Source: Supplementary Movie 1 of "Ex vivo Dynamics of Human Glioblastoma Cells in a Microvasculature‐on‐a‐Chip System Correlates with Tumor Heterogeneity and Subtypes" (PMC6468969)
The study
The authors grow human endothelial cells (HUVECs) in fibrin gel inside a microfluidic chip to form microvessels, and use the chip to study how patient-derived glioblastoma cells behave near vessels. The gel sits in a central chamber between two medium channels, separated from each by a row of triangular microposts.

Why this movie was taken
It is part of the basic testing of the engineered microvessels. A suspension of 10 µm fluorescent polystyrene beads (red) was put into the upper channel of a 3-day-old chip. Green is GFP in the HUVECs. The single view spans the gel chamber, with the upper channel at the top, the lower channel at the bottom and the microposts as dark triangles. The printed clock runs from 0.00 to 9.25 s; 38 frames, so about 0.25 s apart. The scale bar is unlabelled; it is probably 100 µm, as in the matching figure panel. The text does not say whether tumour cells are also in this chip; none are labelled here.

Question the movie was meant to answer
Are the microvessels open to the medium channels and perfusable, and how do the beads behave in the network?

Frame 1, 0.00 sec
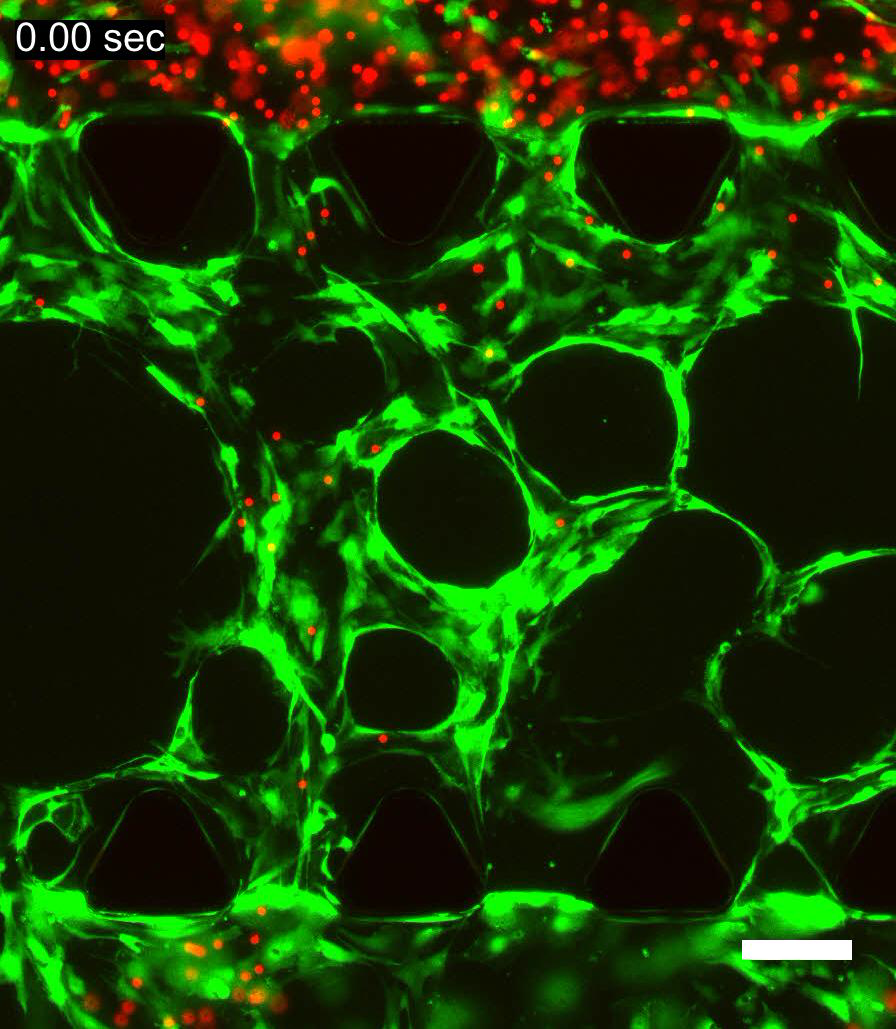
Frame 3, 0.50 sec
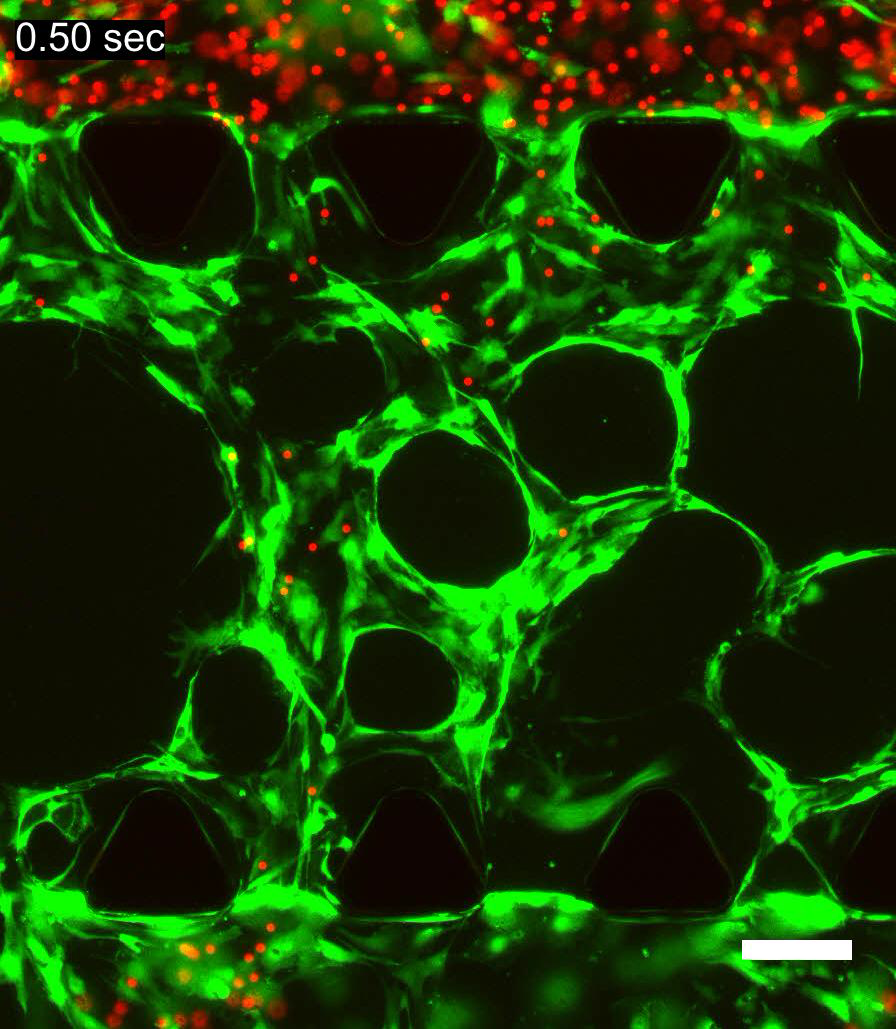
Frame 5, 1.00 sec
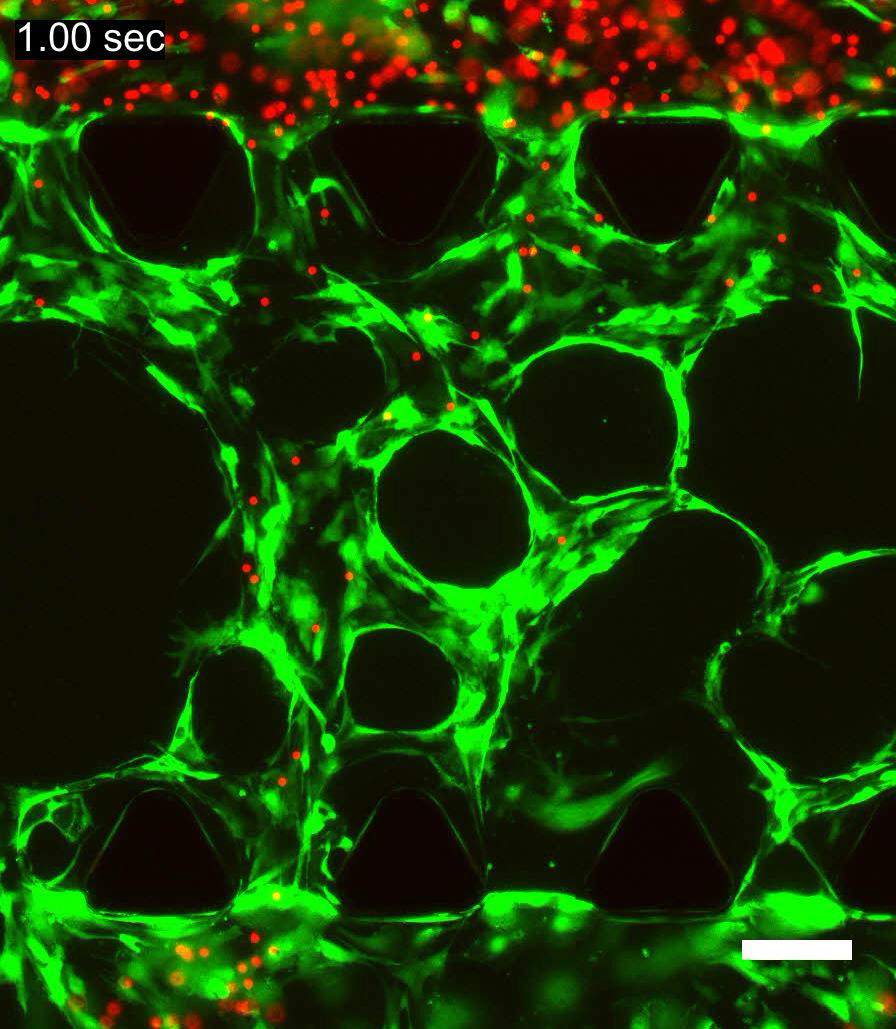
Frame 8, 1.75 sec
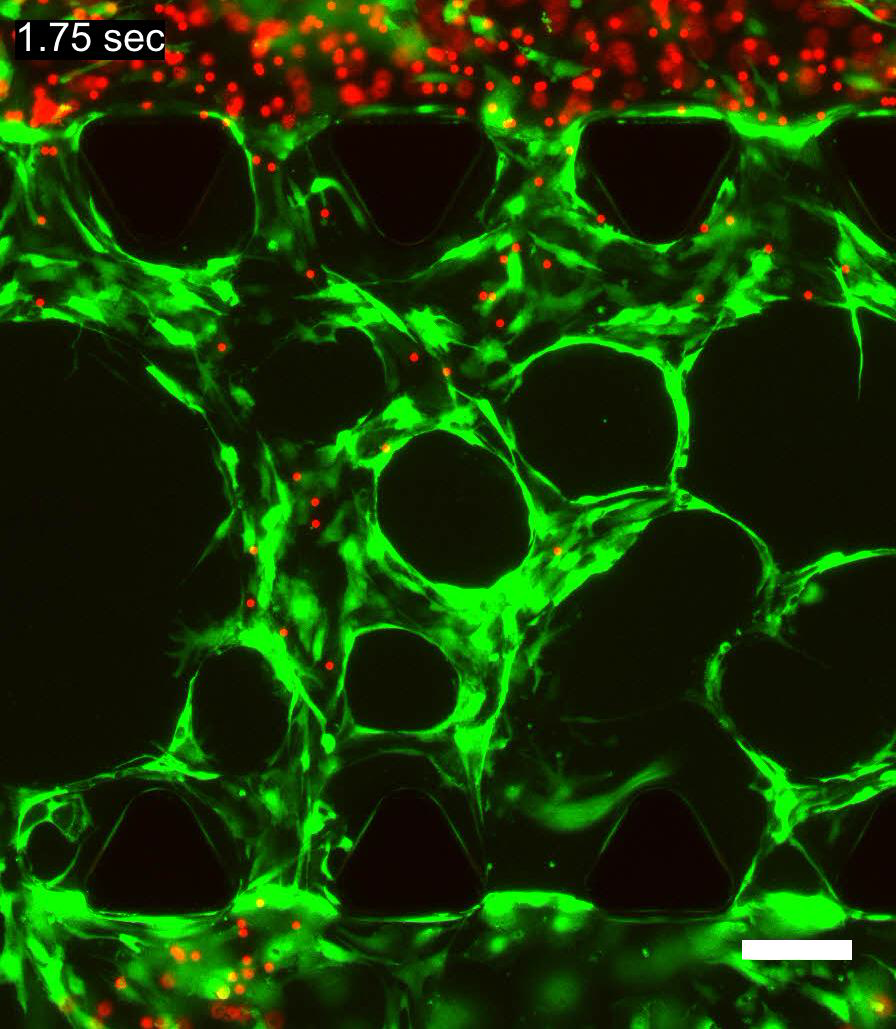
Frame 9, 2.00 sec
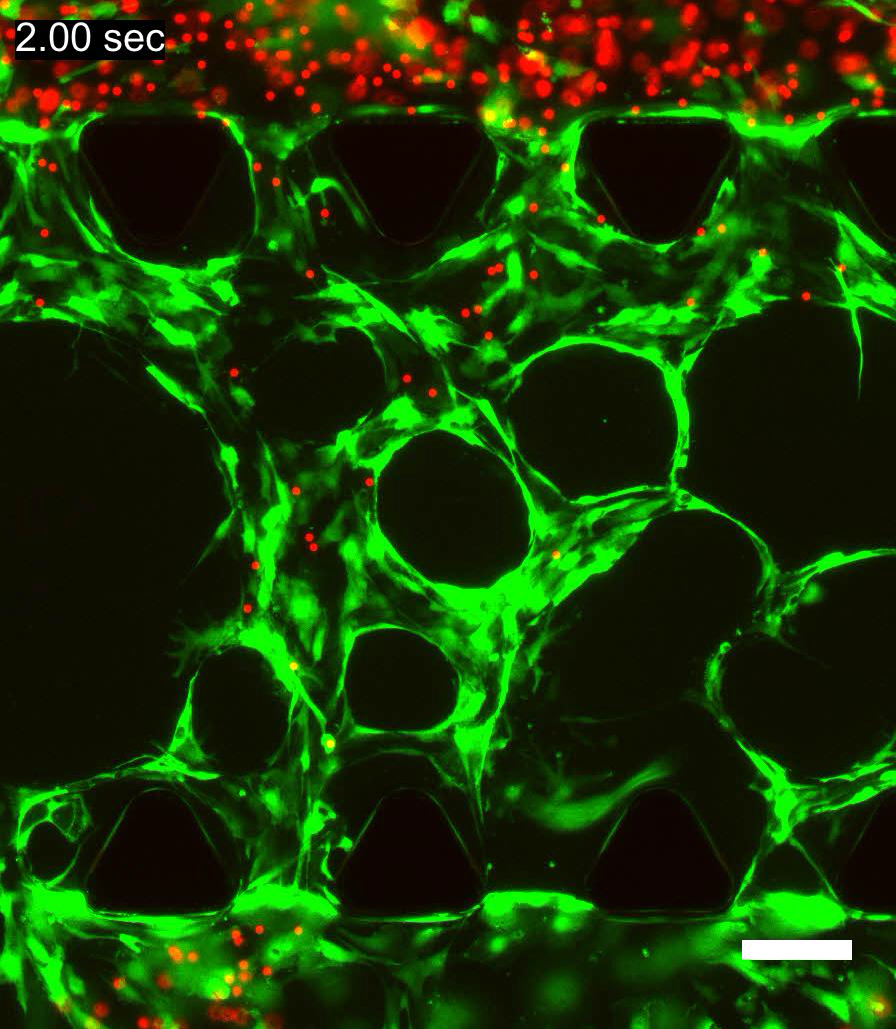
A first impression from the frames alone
A bead creeps steadily out of the bead-poor right-hand side, so fluid must be feeding this branch from the thin strands, the wall or the gel. Seen: one bead starts at the right end of the branch and moves only inward along it for the whole movie. By my estimate it covers about 80 µm (if the bar is 100 µm), at about 15 µm/s in the first 2.5 s and about 5 µm/s at the end. A second bead enters the same junction from the main vessel and also slows. Notes 1-18 treat the branch as bypassed and the thin right-hand branches as having no demonstrated flow. Established: volume is conserved. Inference: steady motion away from the right end needs a source there, and beads approaching from both sides need a sink below the junction. The source could be a patent strand right of the central island, wide enough to have let this bead in earlier, or seepage through fibrin and endothelium. The branch would then be a collecting segment with two inlets rather than a dead end, so being bead-free does not show that the right side is unperfused.

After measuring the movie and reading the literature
Slow bead shows a bead-poor branch carries flow
One bead drifting slowly through a nearly bead-free part of a lab-grown vessel network shows that fluid was moving there, but where that fluid came from was not seen, and flow in much of the network was slowing at the same time.

What cannot be shown comes first. The source of the fluid was not seen: 0 of 15 tracked beads passing the upper end of the likeliest feeding strand entered it, and there is no small tracer or depth stack. Everything about the branch rests on one bead in one movie.

In this chip beads pour from the upper channel down a main trunk to the lower channel, while the right side is almost bead-free. The first reader noticed one bead creeping through a branch there and argued that fluid must enter from the right. The bead is real: tracked in 38 of 38 frames, it moves 92 px (about 84 µm if the bar is 100 µm), slowing from about 15 to 5 µm/s, while stuck beads wander less than 0.1 px. One of 25 tracked trunk beads enters the same junction and slows to about 1 px per frame.

Two details change the reading. First, the bead starts about 105 px left of the far right end, at the mouth of the strand between the central and upper-right islands, and first runs right and downwards. That makes the strand, which abuts the busy diagonal vessel, the natural source. But its neck is no wider in this plane than the bead's image. Thin strands farther right have no demonstrated flow either.

Second, the slowing is not purely local. Of 105 position-matched track pairs, 92 are slower later, and ensemble displacement fell from 23 to 15 px per frame in the trunk and 9.5 to 4 in the right arm; the right inlet went the other way in 2 track pairs. Falling driving pressure is a plausible but untested cause. The bead's deceleration therefore says little about its branch.

The required sink may be visible: in frames 1-2 one bead runs left under the right-hand lower island towards the trunk. That it came through this junction is inference, and the two beads may lie in separate lumens.

So the narrow claim stands: this bead-poor branch carried fluid at least along one bead's path. Feeding by the strand is my best guess, about 60%. Seepage is physically possible, since the paper's fibrin permeability implies about 2 µm/s in bare gel (my arithmetic), but it cannot deliver a 10 µm bead.

The paper reports only that beads crossed the network, and simulates heterogeneous flow in another chip. Fig 1h shows the bead at time zero without comment. PMC12821219, with the same bead size, already computes flow in vessels beads did not enter, including interstitial flow. Nothing general is new. The useful caution is that flow was slowing while this movie was recorded.

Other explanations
1. Inflow along the far-right part of the branch (thin right strands): about 15%. For: a double-walled tube runs along its upper edge. Against: A first moves right and down, not left; 0 beads seen there, though that is equally true of the strand.
2. Seepage through gel and endothelium as the main source: about 8%. For: the paper models fibrin at 1.5e-13 m2, 0.8 cP and 10 Pa, and calls these vessels leakier than stroma-supported ones; over about 1 mm that gives roughly 2 µm/s in bare gel (my arithmetic), not negligible over a large wall. Against: endothelium adds resistance, and seepage does not deliver a 10 µm bead.
3. Pressure run-down, with vessel or gel recoil expelling fluid from a blind end: about 7%. For: flow slows in 92 of 105 track pairs, and A slows with it. Against: B moves into the same junction meanwhile, so an outlet is still needed.
4. Bead sinking or rolling without flow: about 3%. Sedimentation of a 10 µm polystyrene bead is about 3 µm/s and vertical (established physics); A moves up to about 15 µm/s in plane. Near-wall drag may add to late slowing.
Remaining about 7%: other routes out of plane.
Separate question: A and B in different lumens at different depths cannot be settled. It would remove the converging-junction argument but not A's need for a source.

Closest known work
Nearest: PMC12821219 (opened, passages). Same: about 10 µm beads in engineered microvascular networks; streamlines computed in vessels the beads did not perfuse, which lowers the mean velocity; flow across permeable endothelium and gel modelled in 3D; velocities quoted 5 s after setting a 4 mm head. Differs: dextran stacks and simulation, not one bead. Left as new: nothing general, only this one branch in this one chip.
PMC7592787 (opened, passages): self-organised network with beads and dextran; fast, slow and non-flow regions. No source-and-sink argument.
PMC6468969 (source, opened).
PMC6941945, PMC5114676 (not opened, abstracts only): red cells split unevenly at bifurcations, so low particle content need not mean no flow.

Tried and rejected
Stage drift (stuck beads SD 0.04-0.07 px). Duplicated frames: none; one larger frame difference at 13-14, with no jump in A. Focus change: none seen, but saturation limits this. Other beads in right-hand strands: none, with trunk and lower-island beads as positive controls. Beads entering the strand: 0 of 15. Region tracking favours slow beads, so slowing was rechecked by ensemble cross-correlation; that failed in the dense upper channel (weak, inconsistent peaks), and the right inlet went the other way by tracking. Automatic post-pitch measurement failed (no posts found). Scale is uncertain: a bead image 8 px wide is smaller than the 11 px expected for 10 µm at 1.1 px/µm, and the stated 1300 µm chamber is wider than the roughly 800 px between post rows, so absolute speeds may be off by tens of per cent; ratios and directions are unaffected.

